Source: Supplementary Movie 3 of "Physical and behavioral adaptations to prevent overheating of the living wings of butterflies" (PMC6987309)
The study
The authors examine the tissues inside the wings of adult butterflies, the thermal properties of different wing regions, and how butterflies behave when their wings are heated.

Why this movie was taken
It is part of the description of what is inside wing veins. The animal is an adult painted lady, Vanessa cardui. It was anaesthetised with CO2, the scales were brushed off both sides of the wing, and it was fixed with wax to microscope slides and filmed through a light microscope with a CCD camera. No stain is mentioned for this movie. A title card marks the filmed stretch of a radial vein (red box on a wing map); the close-up shows the vein running horizontally. The paper says larger veins hold a central tracheal (air) tube and one or two hemolymph channels, and that semitransparent cells (hemocytes) in the channels serve to follow the fluid. Red arrows labelled 'Hemolymph flow' were added by the authors. A label gives 16x speed on the close-up; a printed clock reads 17:14:20 in the last frame (units not stated). No scale bar is visible; which side of the close-up faces the wing base is not stated.

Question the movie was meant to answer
Does hemolymph move in the vein, in what manner over time, and do the vein's inner compartments change?

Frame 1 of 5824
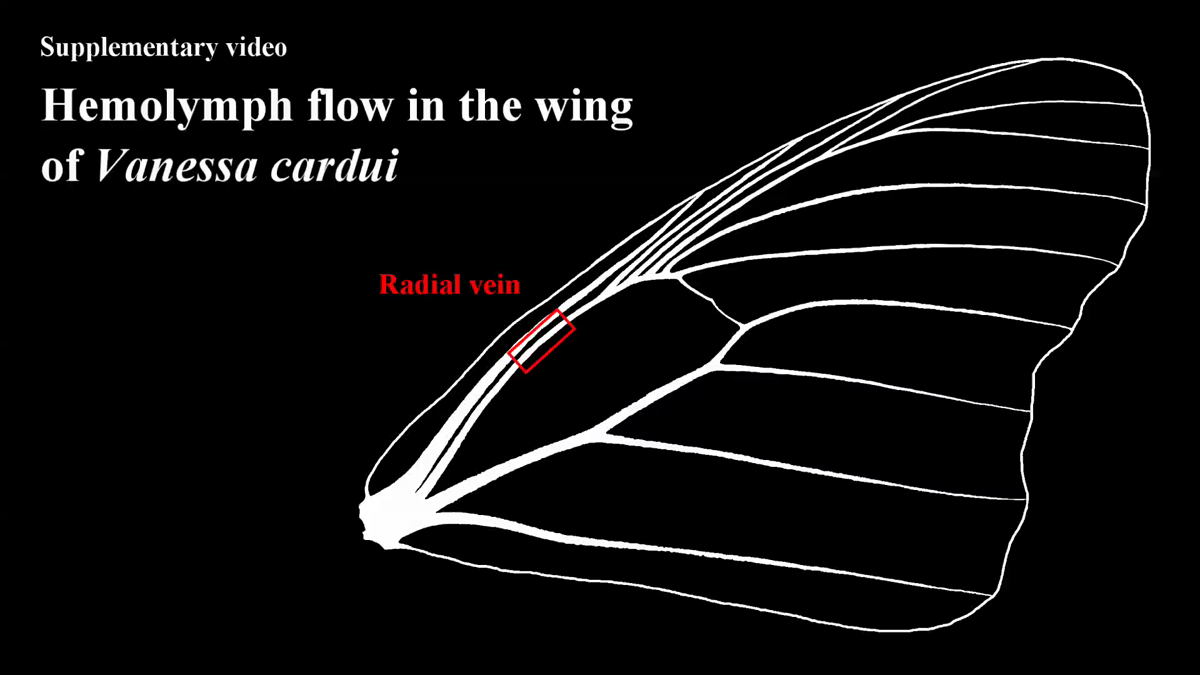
The adult butterfly wing is a living organ supplied through its veins, cuticular tubes that hold hemolymph, a central air-filled trachea and nerves; stained sensory fibres run inside the hindwing veins of this same species in another movie of the study. The map shows these veins as thick trunks at the wing hinge that branch and thin toward the margin. The filmed stretch is a radial vein near the leading edge, proximal to its outer branches, so whatever fluid passes here probably serves much of the front of the wing.

Insect circulation is open: the dorsal heart and thoracic wing hearts move hemolymph, which carries nutrients, water and hemocytes to living wing cells, while the trachea delivers oxygen as gas. In many insects hemolymph circuits the wing in one direction. In the Atlas moth it moves tidally, into all veins and then out, driven by thoracic wing hearts, air sacs and the vein tracheae together [PMC10036482]. Contracting tracheae give up air and leave more of the vein to hemolymph [PMC8444497], so one compartment should shrink as the other swells. The movie can test this by following drifting hemocytes and the tracheal wall, although CO2 anaesthesia may alter the heartbeat and ventilation.

This frame is only an anatomical drawing, so it shows no living tissue and the state of flow is still unknown.

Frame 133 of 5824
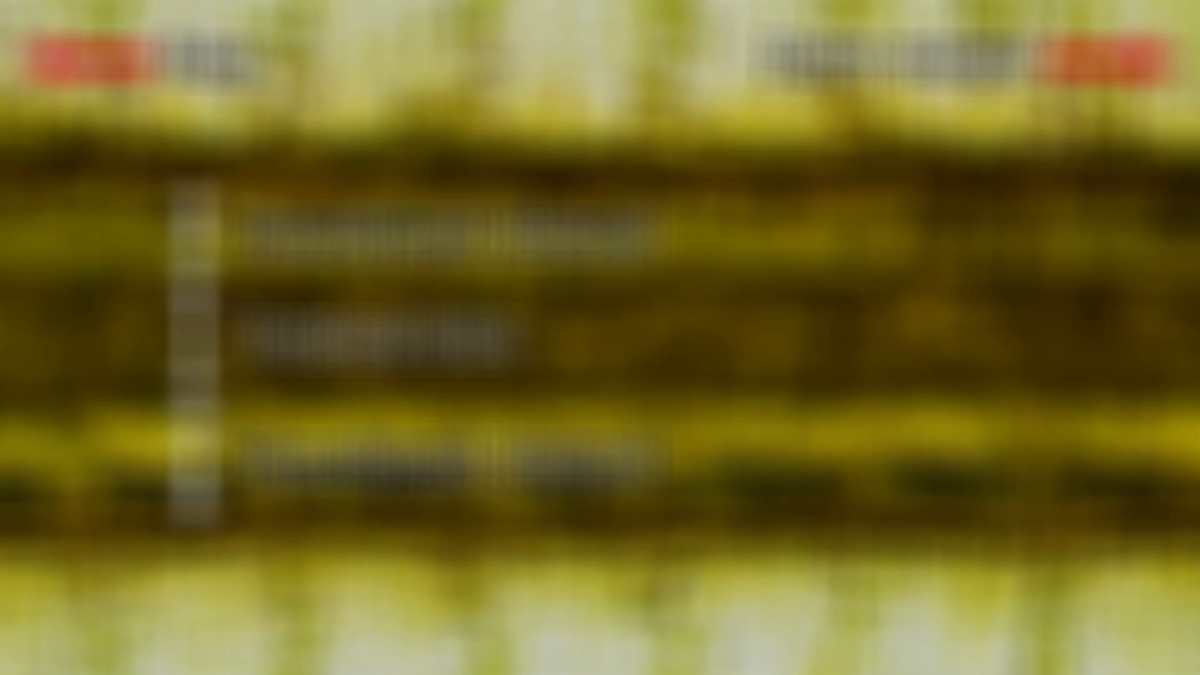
The living radial vein now comes into view, and it is divided lengthwise into parallel compartments: a broad, dim core flanked on each side by a band that transmits more light. This fits a central trachea with a hemolymph channel on either side. The air-filled core would scatter light where gas meets fluid, while the watery channels would let more of it through. Sharing the tube this way would place oxygen supply and fluid supply side by side along the wing.

The vein's dark edges are probably thicker, pigmented cuticle. The membrane beyond is much paler, as expected for thin cuticle stripped of scales, and its faint cross-bands may be rows of scale sockets, which usually run across the veins.

The view is still blurred by the transition from the map, so no hemocyte can be resolved and neither flow nor any change in tracheal width can be judged. The compartment widths here are not yet a reliable baseline.

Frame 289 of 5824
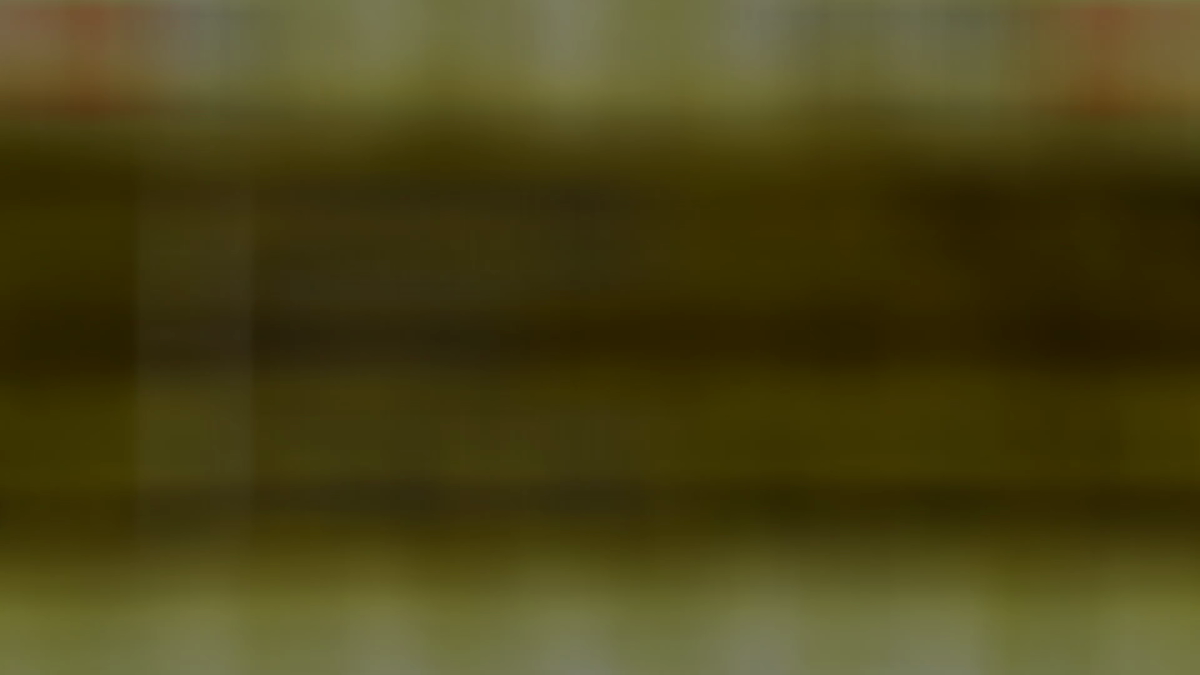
The radial vein's layout is now confirmed, but no movement has been shown. The authors' labels identify the dim core as the tracheal tube and the bands on either side as hemolymph channels, and they mark which end leads to the wing base and which to the outer margin, so any later drift of hemocytes can be read as fluid entering or leaving the wing.

The trachea takes up somewhat over a third of the labelled interior. The two channels are unequal, one roughly half again as wide as the other. If both stay open, the wider one would probably offer less resistance to hemolymph.

The mottled texture in the channels stays identical throughout the sharp view. This is probably a held still, so it is not evidence that hemolymph is stagnant. The vein then blurs in another transition, and its altered banding cannot be taken as tracheal narrowing. The labelled widths give a provisional baseline for judging that later.

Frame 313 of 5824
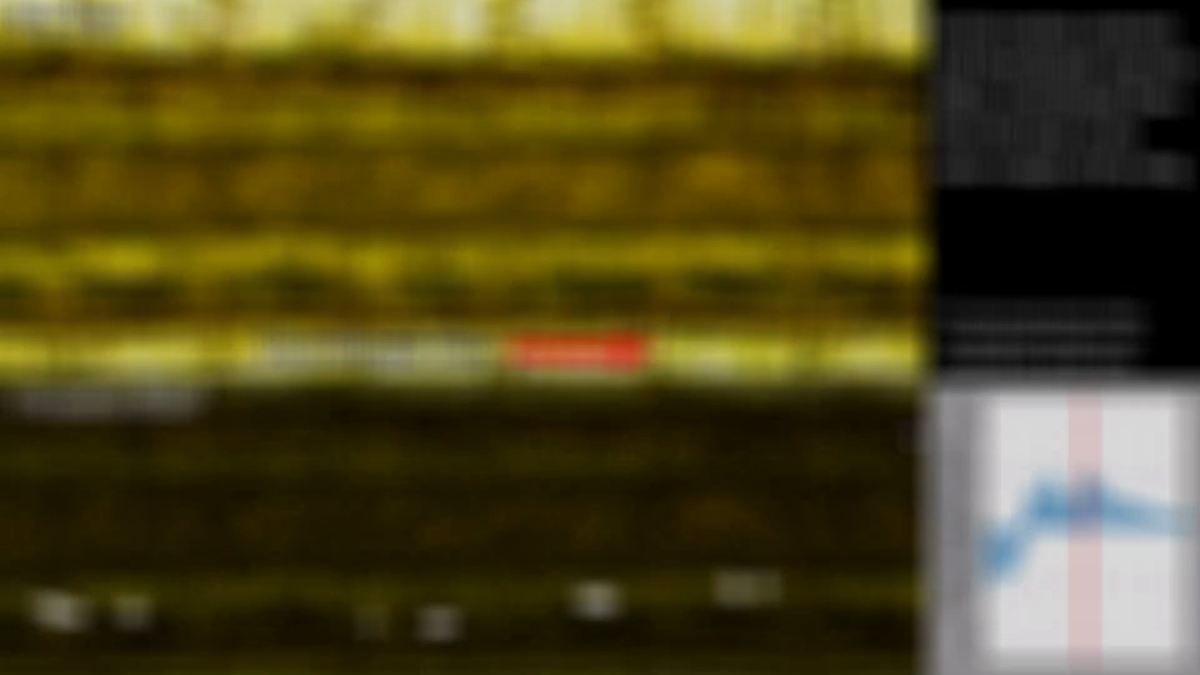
Hemolymph in this vein appears to be carrying discrete cells along one side. A lower, darkened copy of the vein shows about half a dozen bright, separate bodies. All lie in the channel beside one face of the trachea, seemingly the wider one, with none in the core or the opposite channel. They are probably hemocytes picked out by image processing that suppresses the stationary tissue. If so, flow may be concentrated in this channel, though cells in the other could be too few or too faint to pass the filter.

The bodies hold essentially the same positions over the few clear frames, so this movie has not yet shown drift; the flow arrow is the authors' annotation. The accompanying trace rises, levels off and slowly declines, with a band marking part of the plateau. If it plots flow, transport is unsteady, but its axes are unreadable. The changed layout and blur prevent any comparison of tracheal width with the baseline.

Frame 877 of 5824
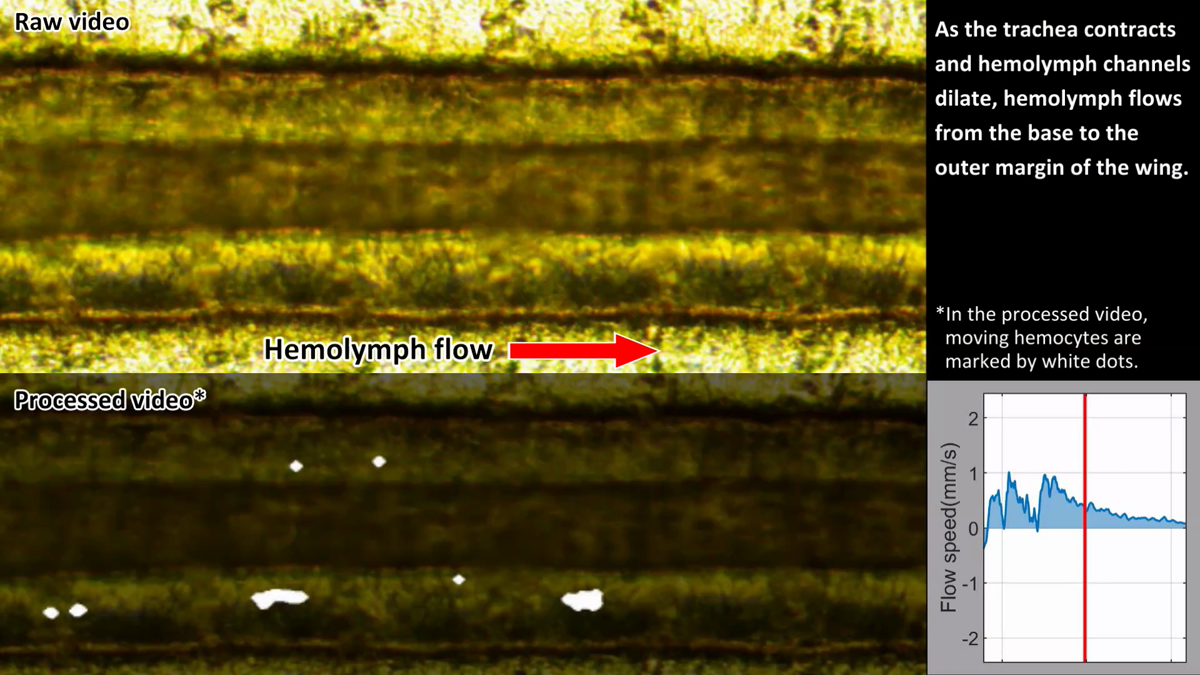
Hemolymph is moving outward through the vein, and this inflow is slowing while the trachea gives up space. The labelled trace falls from roughly 0.9 to 0.4 mm/s without changing sign, and the authors' caption gives the direction as base to margin. The marked hemocytes turn over, with new groups replacing old ones, so individual cells cannot be followed here.

Most cells travel in the wider channel, but a minority, roughly one in six, appear in the narrower one. This corrects my suggestion that flow might be confined to one side: both channels conduct, perhaps with more cells taking the lower-resistance path.

The trace also shows that flow was negative shortly before, then turned positive in surges, which supports tidal transport over one-way circulation. The surges may be pumping strokes, and the smooth decline is probably the channels approaching a filled state.

The caption attributes inflow to tracheal contraction, and the trachea does narrow steadily here, by about a tenth, dimming slightly as both of its borders draw inward between fixed cuticular walls. The narrowing slows as inflow slows, so this is probably the end of a larger contraction.

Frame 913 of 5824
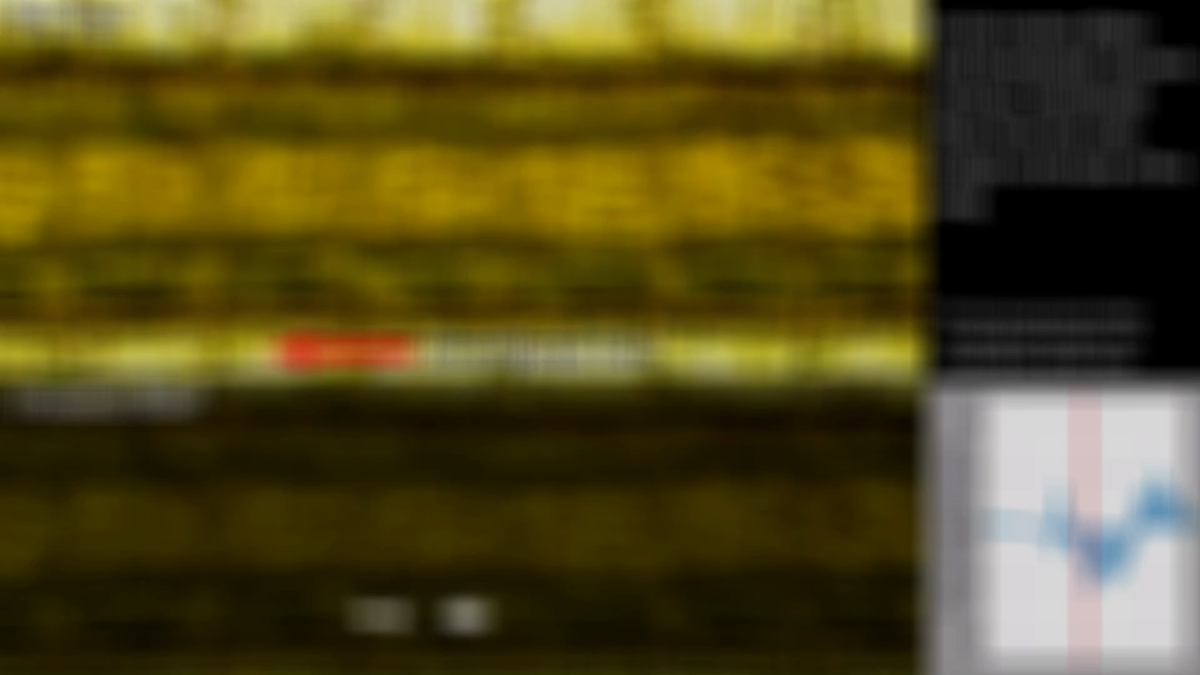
Hemolymph is now shown running toward the wing base, with the trachea swollen. The clip was cut through black, so no turnaround was shown, and the two clips need not follow each other in real time. The authors' flow arrow points the opposite way from before, and the blurred trace passes from a low positive tail through a brief rise to negative values at the cursor. This strengthens the case for tidal transport, and a later positive swing suggests the outflow will be brief. Two faint groups of marked hemocytes lie in the wider channel, but their drift cannot be followed.

The compartments differ from the inflow clip in width as well as light. Even through the blur the trachea is about half again as wide as at the end of that clip, and it now transmits more light than the channels, which are squeezed. Tracheal inflation could therefore press on the channels and expel fluid. The brightening weakens my earlier account of the dim core as simply air scattering light; refocusing could contribute.

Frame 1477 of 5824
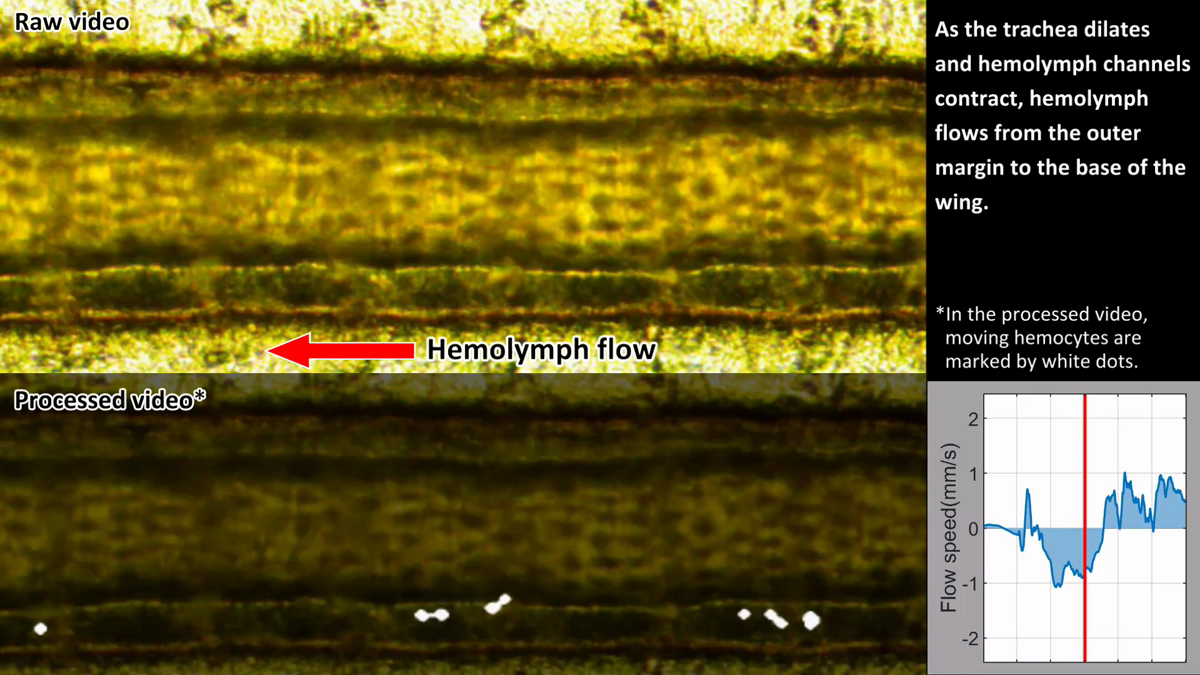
Hemolymph is draining from the wing toward the base through both channels, in a sustained but uneven outflow. The trace peaks near −1.1 mm/s, eases to about −0.7, strengthens again to roughly −0.9 and is now starting to weaken, so expulsion has more than one push. The caption confirms that the marked bodies are moving hemocytes. They appear in either or both channels at different moments, though direction still rests on the arrow and trace because individual cells cannot be followed.

The sharp trace places this clip in the cycle: the positive surges that lie ahead of it are the same ones plotted around the earlier inflow clip. The outflow therefore came first, about a minute before that inflow, and the two clips show one emptying and its refilling in reverse order.

The trachea fills about half the vein, against about a third during inflow, and the channels are narrower and nearly equal. This supports the captioned exchange of air for fluid volume. Yet the trachea widens only about 5% more during this stretch, so most local dilation happened before it. The continuing flow probably reflects small volume changes summed along the vein farther out, or suction from the thorax.

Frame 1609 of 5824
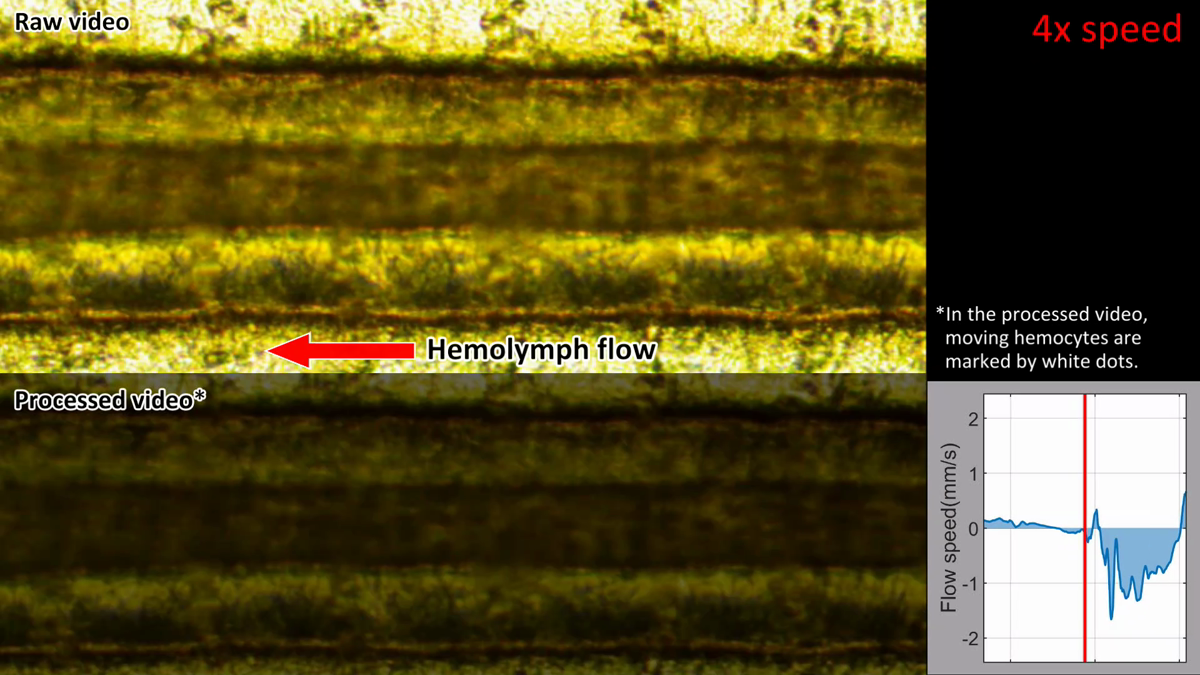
Hemolymph is almost at rest in a wing whose channels are filled, probably just before it drains again. After a cut to a 4x segment, the trace has sunk slowly from about 0.15 to just below zero and no hemocytes are marked, so the basal arrow indicates a weak outflow only. A small dip, a brief inward surge and then strong outflow lie ahead on the trace, much as before the last outflow but with a different peak, near −1.6 mm/s. This is probably a separate cycle with a recurring turnaround.

The trachea is back to just over a third of the vein, dim, with wide, unequal channels, although the narrowing that led to this state fell outside the clip. Narrow and dim versus wide and bright now recur together, so brightness probably follows tracheal shape and not refocusing alone.

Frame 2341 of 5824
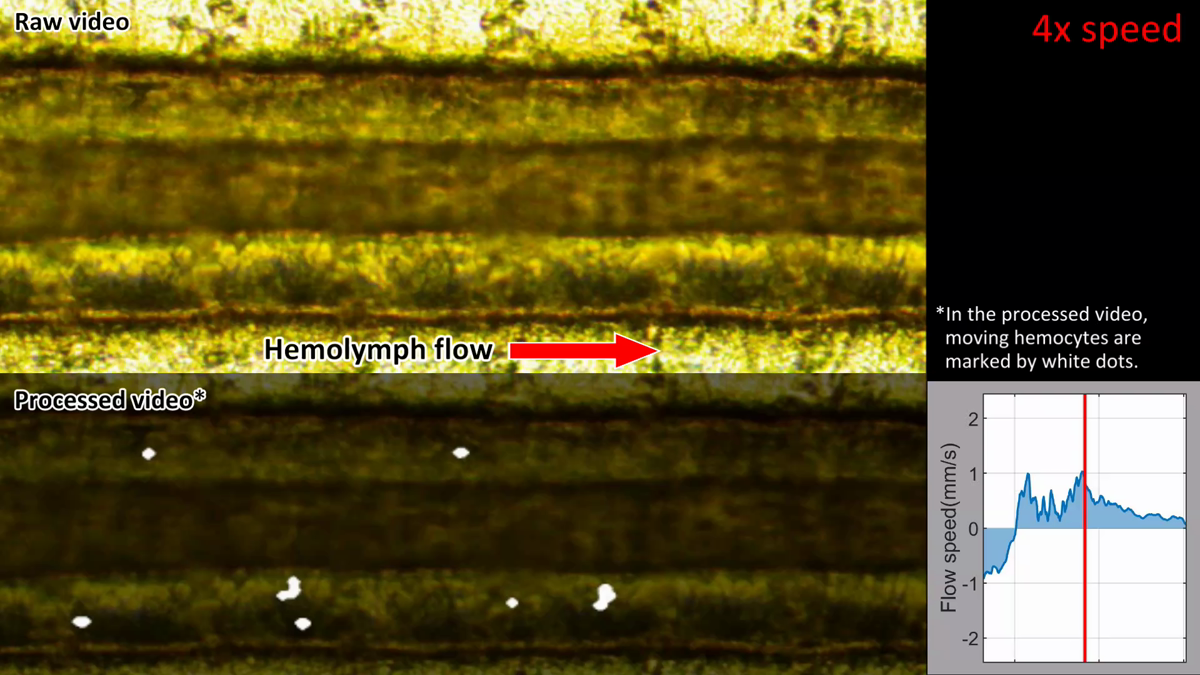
The wing has completed one tidal cycle: hemolymph drained toward the base, and then fresh fluid pushed in. By the strongest outflow, near −1.6 mm/s, the trachea had already widened from about a third to about half of the vein and brightened, squeezing both channels. It widened only about a tenth more as outflow faded in successive pushes. It began to shrink just before the authors' arrow turned outward, then narrowed and dimmed mostly during the uneven early inflow. The cuticular walls stayed put throughout, so air and hemolymph are trading space inside a stiff tube, and brightness follows tracheal shape without refocusing.

Inflow has just passed a second peak near 1 mm/s, although the trachea here has already given back about three quarters of its expansion. Local change therefore runs ahead of the flow in both directions, probably because more distal stretches are still emptying or filling when this one has nearly finished. Marked hemocytes appear in both channels during outflow as well as inflow, with a minority in the narrower one, so the squeeze leaves that channel open.

In the Atlas moth, wing hearts, thoracic air sacs and tracheae act together in such alternation [PMC10036482]. The order at this one site cannot show which drives which.

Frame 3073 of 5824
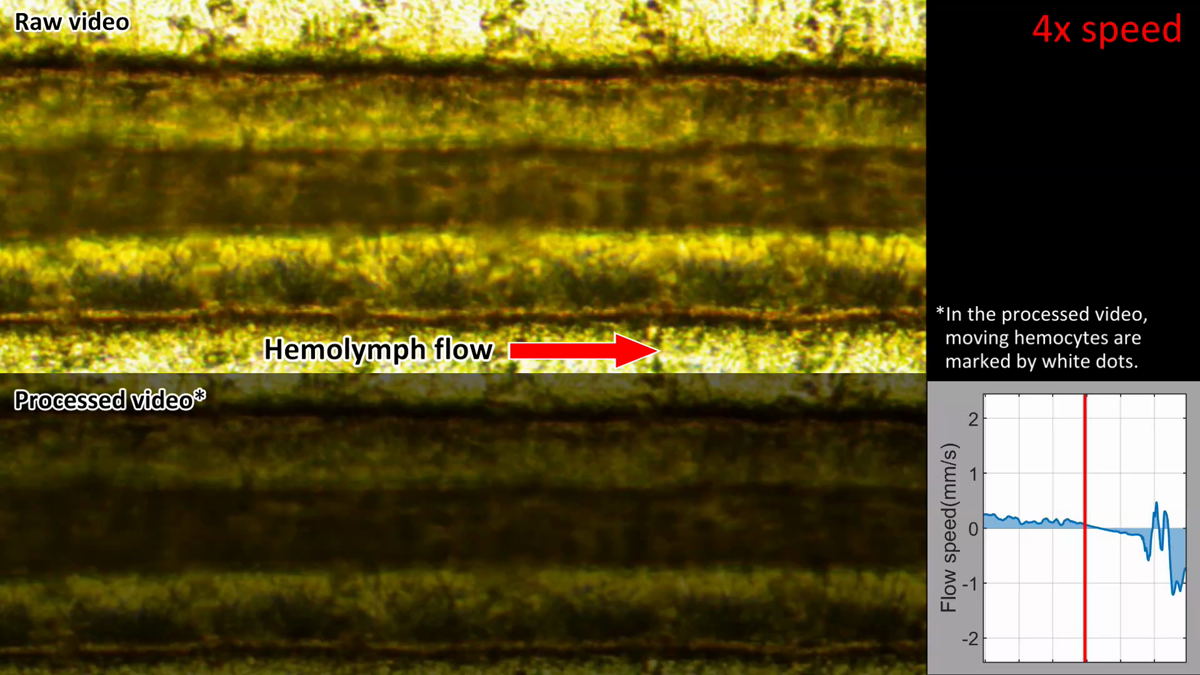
The wing has finished filling, and hemolymph in this vein is coming almost to rest. Inflow fell quickly at first, from about 1 mm/s to roughly 0.4, then ebbed through a long tail of 0.1–0.2 mm/s to just above zero, without the strong surges seen earlier. That shape suggests passive settling toward a pressure balance more than continued strong pumping, though the small ripples could be weak strokes. Marked hemocytes dwindle to none, with the last few in the wider channel. The filter marks only moving cells, so this reports slowing, not loss of cells.

The trachea creeps narrower by about another fifth, from just under two-fifths to about a third of the vein, and darkens while the cuticular walls stay put. It reaches its narrowest just as the flow dies away, so local filling continued slowly through the whole tail.

The trace ahead shows weak backflow, brief inward surges, then outflow beyond −1 mm/s. This resembles the earlier turnaround and supports a repeating cycle.

